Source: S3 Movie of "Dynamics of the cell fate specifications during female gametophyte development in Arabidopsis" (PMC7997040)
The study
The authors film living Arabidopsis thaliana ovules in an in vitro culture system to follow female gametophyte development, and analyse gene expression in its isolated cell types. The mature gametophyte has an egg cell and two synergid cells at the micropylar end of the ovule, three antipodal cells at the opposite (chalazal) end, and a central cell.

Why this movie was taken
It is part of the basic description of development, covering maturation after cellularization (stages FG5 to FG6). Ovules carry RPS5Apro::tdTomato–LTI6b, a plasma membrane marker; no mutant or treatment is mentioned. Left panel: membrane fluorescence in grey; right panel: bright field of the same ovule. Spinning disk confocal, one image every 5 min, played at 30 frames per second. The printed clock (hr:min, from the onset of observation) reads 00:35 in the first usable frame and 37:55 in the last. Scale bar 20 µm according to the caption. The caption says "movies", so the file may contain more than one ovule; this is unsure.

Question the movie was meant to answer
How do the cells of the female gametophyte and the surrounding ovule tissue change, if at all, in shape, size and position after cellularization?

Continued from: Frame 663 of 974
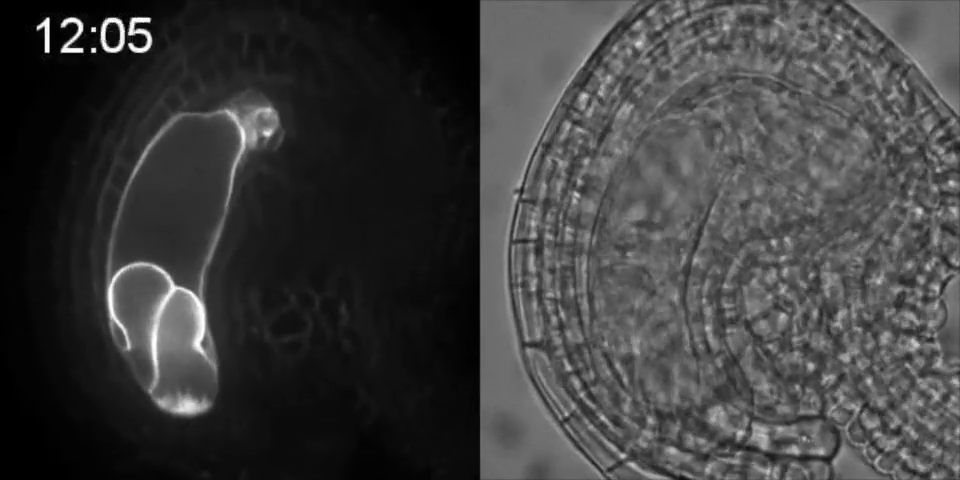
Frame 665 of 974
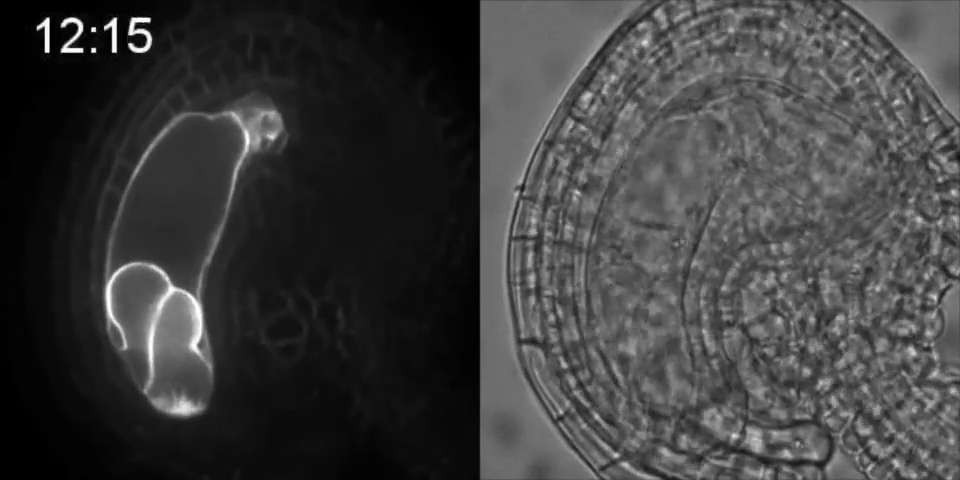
The female gametophyte does not measurably grow in these ten minutes. Its micropylar end swings slightly outward as the antipodals shift the opposite way, yet the distance between them is nearly unchanged, so the ovule has probably turned a little. Chalazal integument walls also sharpen, showing a slightly different plane. The small ring among the antipodals becomes a lattice with dark interiors, which favours a changed slice over one cell rounding up, and the cells remain partitioned.

The egg apparatus keeps its shape, including the fringed base. In both micropylar cells, the diffuse label weakens near the level where the bright membrane against the central cell gives way to a faint sac flank. Two labelled membranes probably lie pressed together along the bright boundary, and the lobes may glow from similar boundaries just outside the plane. The grading from bright lobe to dim base is therefore weak evidence for a hidden overlapping cell.

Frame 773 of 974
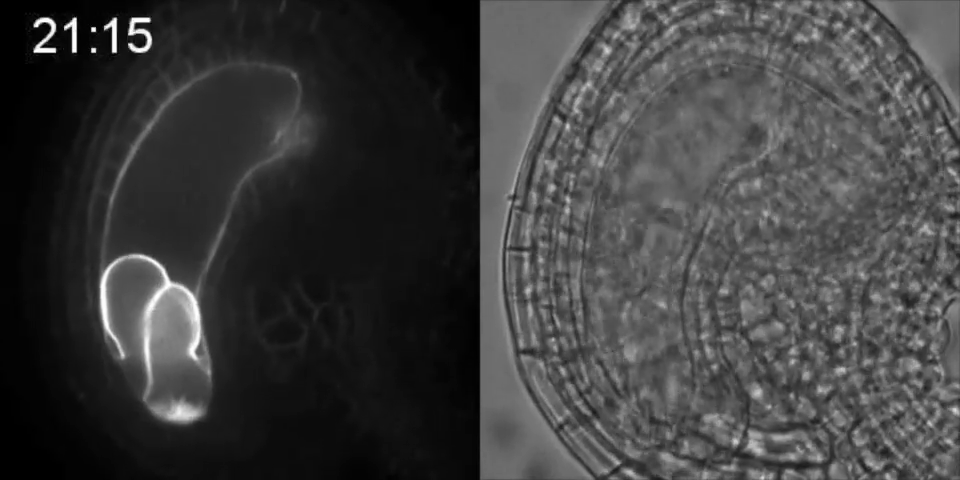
The central cell now expands asymmetrically, growing past the antipodals instead of pushing them straight ahead, and its sectional area rises by more than half in nine hours. Its outer shoulder rises into a dome by about 15:15, then extends steadily chalazally and curves over the cluster, leaving the antipodals in a recess on the sac's concave side. Antipodal position therefore no longer measures sac length well. Vacuolar turgor probably drives this, with growth directed where the surroundings yield. The sac's outer edge lies against inner integument cells, as expected where nucellar tissue is displaced or broken down, although that loss is not itself resolved.

From about 14:00 the antipodal label dims, and from about 18:15 its partitions blur badly. By 21:15 the cluster is roughly half as bright, while the adjoining central cell membrane stays sharp and loses only about a sixth. General fading or loss of focus across the chalazal end therefore explains little of it; the growing central cell may be displacing the antipodals out of the plane, or they may be starting to degenerate.

The egg apparatus barely changes and keeps its bright outlines and membrane-rich base. Expansion is thus concentrated in the central cell, with no visible synergid collapse to suggest pollen tube arrival.

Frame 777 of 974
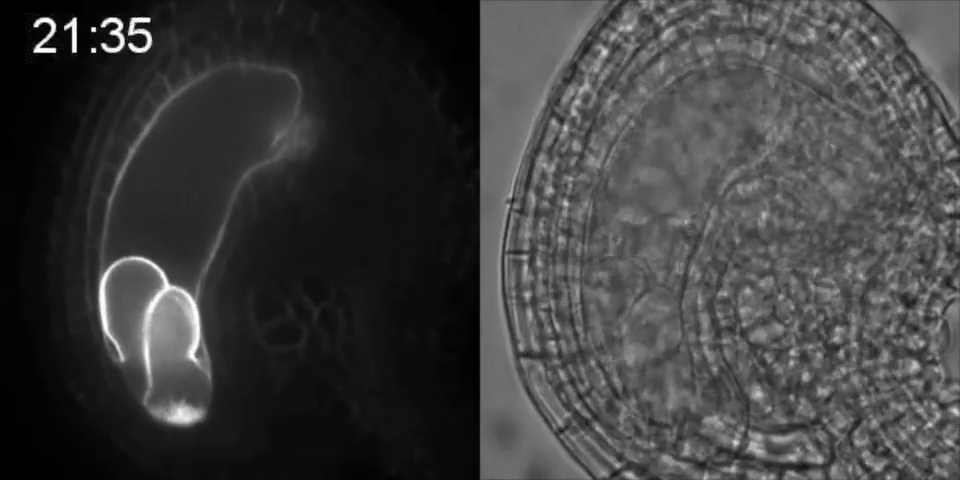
The female gametophyte does not measurably grow or reshape in these 20 minutes, so the central cell's expansion past the antipodals remains a process of hours. The whole ovule moves briefly at 21:25 and nearly returns. The sac, egg apparatus and integuments all travel together, so this is not a cell response.

A slightly different section clarifies the egg apparatus. Rounded cell boundaries now emerge in bright field where the membrane marker outlines the micropylar lobes, an independent sign that these cells are still turgid and intact. A faint second membrane profile lies just beneath the presumed synergid's cap. It could be a fold, an obliquely cut membrane or a neighbouring cell overlapping in depth, so it keeps the hidden-cell possibility open without settling it. The fringed, membrane-rich base is unchanged.

The antipodal membranes stay blurred but fade no further. This weakly favours their lying partly out of plane over rapid degeneration, although slow decline would not show in so short a time.

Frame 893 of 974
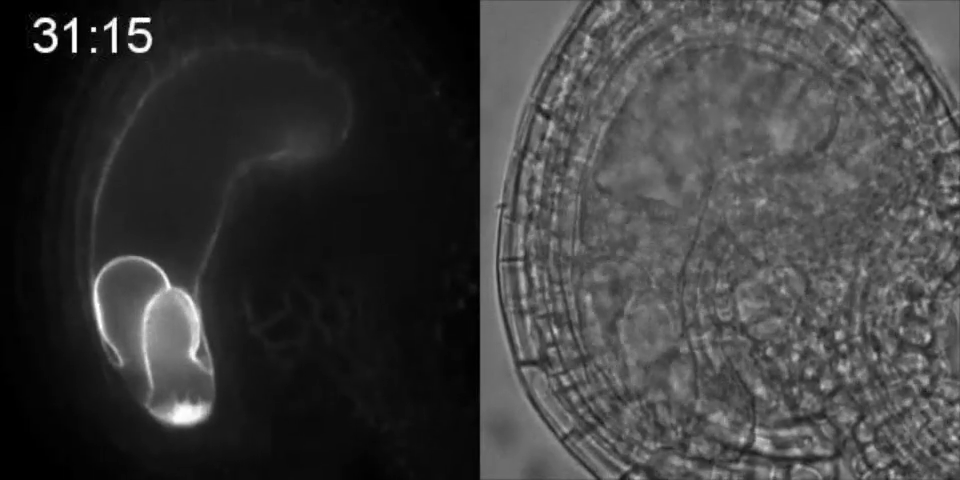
The central cell keeps growing past the antipodals, its chalazal end swelling into a rounded lobe that hooks around them. Its sectional area rises by about a third over nearly ten hours while the micropylar base barely moves, so tilt is a poor explanation. Bright field now shows the lobe's curved edge too. Vacuolar turgor probably drives it into yielding nucellar tissue, and the ovule's outer surface edges outward slightly. The presumed egg also swells, its dome widening by roughly an eighth, though a section nearer its widest part could contribute.

The central cell's membrane label weakens chalazally while the egg apparatus stays bright, which argues against general bleaching; stretching, lower expression or a tilted plane could contribute. The antipodals become a diffuse labelled patch that partly overlaps the lobe, as cells lying outside the plane would, but without resolvable partitions their survival cannot be judged.

The presumed synergid's base brightens and its fringe thickens, unevenly at first and clearly from about 29:00, suggesting further membrane accumulation at the filiform apparatus, though focus may contribute. The narrow central cell wedges beside both micropylar lobes become clearer, supporting their attachment near the base. Both lobes remain rounded, without visible synergid collapse.

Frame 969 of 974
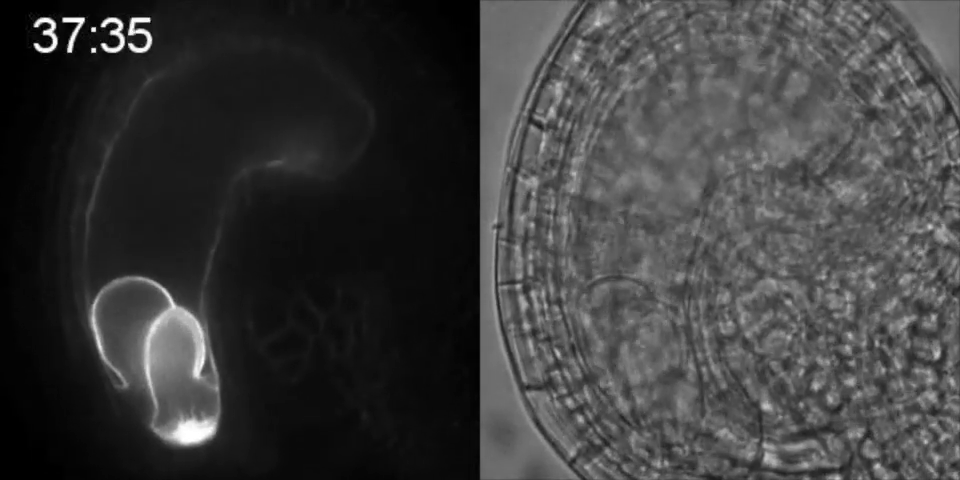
The central cell is still enlarging with no sign of slowing: its sectional area rises by roughly a fifth between 31:15 and 37:35, and the female gametophyte remains intact. Its chalazal lobe extends further around the antipodals, probably driven by vacuolar turgor. The micropylar base moves the opposite way, but nearby integument cells travel with it, so that displacement may be tilt or growth of the whole ovule.

The egg apparatus is carried with its base, and the presumed egg keeps swelling, its dome again widening by roughly an eighth. The dome's edge becomes distinct in bright field, further evidence of an intact cell, although a section through a wider part could exaggerate the growth. The presumed synergid keeps nearly the same size. The central cell wedge beside it widens, so its chalazal part now stands clearer of the sac wall; wall expansion or a shifting plane could cause this. The membrane-rich projections persist, consistent with a filiform apparatus, and neither micropylar cell collapses.

One short membrane sharpens within the antipodal region, but their partitions stay unresolved and their fate remains open.

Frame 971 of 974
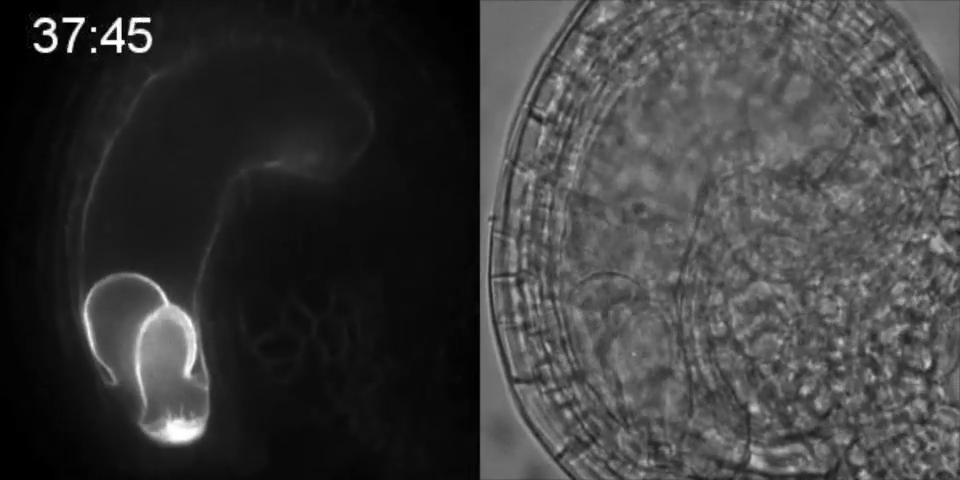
The female gametophyte shows no resolvable growth in these ten minutes. The egg apparatus and its membrane-rich base swing outward together with the sac flank and integuments, while the chalazal lobe stays nearly still. The ovule has therefore probably turned about its chalazal side, and a swing this quick is clearly not growth.

Both micropylar cells keep their rounded outlines, and the dome's edge remains visible in bright field, so they still look turgid and intact. The fringed projections at the presumed synergid's base persist through the tilt, as expected of a three-dimensional filiform apparatus. The broad membrane band on its cap could be closely apposed or obliquely cut membranes, or an overlapping cell.

Bright field now shows a small lens-shaped outline near the chalazal recess. It might be an antipodal or nucellar cell, but without a matching membrane profile it does not settle whether the antipodals survive.

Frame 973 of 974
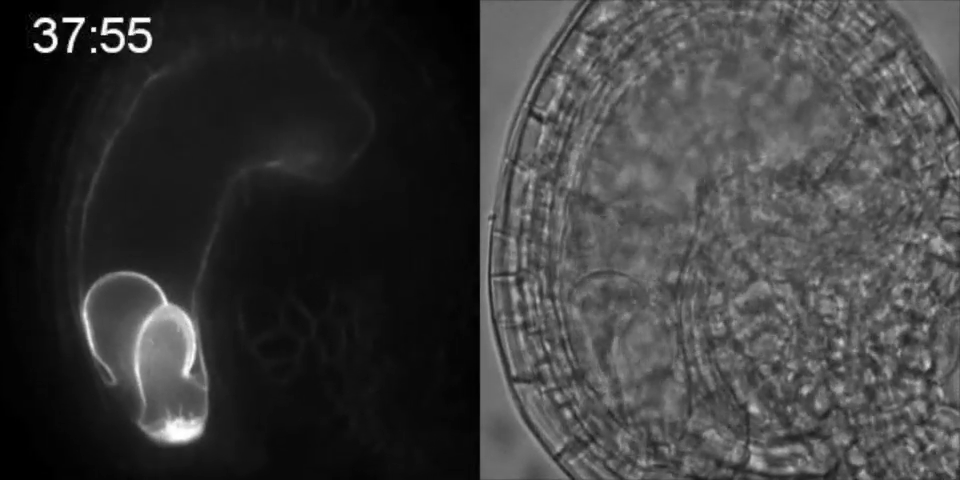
The female gametophyte ends the record without measurable growth or rearrangement. Over these ten minutes the central cell, both micropylar lobes and the membrane-rich base keep their outlines and spacing, as expected when turgor and wall yielding add size only over hours. Neither micropylar cell collapses, so at least these two look intact at 37:55, with no visible sign of pollen tube arrival.

Bright-field texture inside the sac changes much more than the membranes do, and a small dark body in the central cell is no longer distinct where it was. Cytoplasmic streaming around the vacuole could cause this, but a slight focus shift is equally plausible because surrounding tissue also changes texture.

The lens-shaped outline near the chalazal recess has faded, so my suggestion that it might be an antipodal or nucellar cell has little support. Antipodal fate remains unresolved. The clearest conclusion is that the central cell kept expanding after cellularization, to more than three times its starting section in this record, while the presumed egg's dome also widened and the synergid profile largely held its form.

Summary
After cellularization, the female gametophyte's central cell keeps expanding, probably by vacuolar turgor against yielding walls and nucellar tissue, while the egg apparatus takes on its fertilization-ready form. In the first record, labelled FG5 onward, the presumed egg pushes a dome into the central cell from about 03:00 and widens until about 14:00. The sac lengthens for hours as the antipodals move chalazally, still labelled and partitioned. A membrane-rich micropylar base, probably the synergids' filiform apparatus, builds from about 03:00 to 08:00 and persists.

The second record, probably another ovule from FG6, restarts at 00:05. Its central cell grows slowly until about 08:00, then faster, domes past the antipodals by 15:15 and hooks around them by 37:55, more than tripling its sectional area. The presumed egg's dome widens until about 09:35, pauses, then widens again from about 22:00, while the presumed synergid changes little. The antipodals dim from about 14:00 and become unresolvable. Neither visible micropylar cell collapses, so nothing here indicates pollen tube arrival. Integument layers stay orderly while the ovule enlarges modestly.

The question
The movie answers partly. It clearly shows that cellularization does not end growth: the central cell enlarges greatly (frames 53 to 341; 519, 773 and 973), the antipodals are displaced, and the egg dome enlarges in separate episodes (frames 93 to 217; 777 to 973). The ovule surface moves outward slightly; surrounding cells keep their layers, but nucellar yielding is inferred.

Because each frame is one optical section and the ovules tilt, it does not securely give cell volumes or antipodal fate. Egg and synergid identities are inferred from shape and position, though ovules with cell-specific reporters in the same study support them. The marker cannot show polar nuclear fusion, and joining the records into one timeline is unsafe.

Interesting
1. The central cell grows around the antipodals (frames 773 and 973), while their label dims faster than the membrane next to them. Growth may follow weak nucellar tissue and push the antipodals out of the plane, or they may be degenerating. The bypass is fairly certain; the cause is a guess. Three-dimensional imaging with nucellar and antipodal markers, plus local nucellar ablation, would test it.

2. The presumed synergid base carries a membrane-rich fringe by about 02:15 of the second record. It brightens to about 07:35, dims to about 16:00, then brightens and thickens late (frames 609, 711 and 945). The late rise could be filiform apparatus growth, but the earlier reversal shows that focus matters, so my confidence is low to moderate. Optical stacks with a synergid marker and cell wall stain, or *myb98* mutants, whose gene acts in filiform apparatus development [PMC10200956], would test it.

3. Bright membrane ends abruptly along the micropylar lobes, beside narrow central cell wedges (frames 773 and 973). The central cell may wrap their chalazal ends, so two apposed membranes add their signals. I am moderately confident; higher egg-apparatus expression is an alternative. Cell-specific membrane markers in two colours, or electron microscopy, would distinguish these.

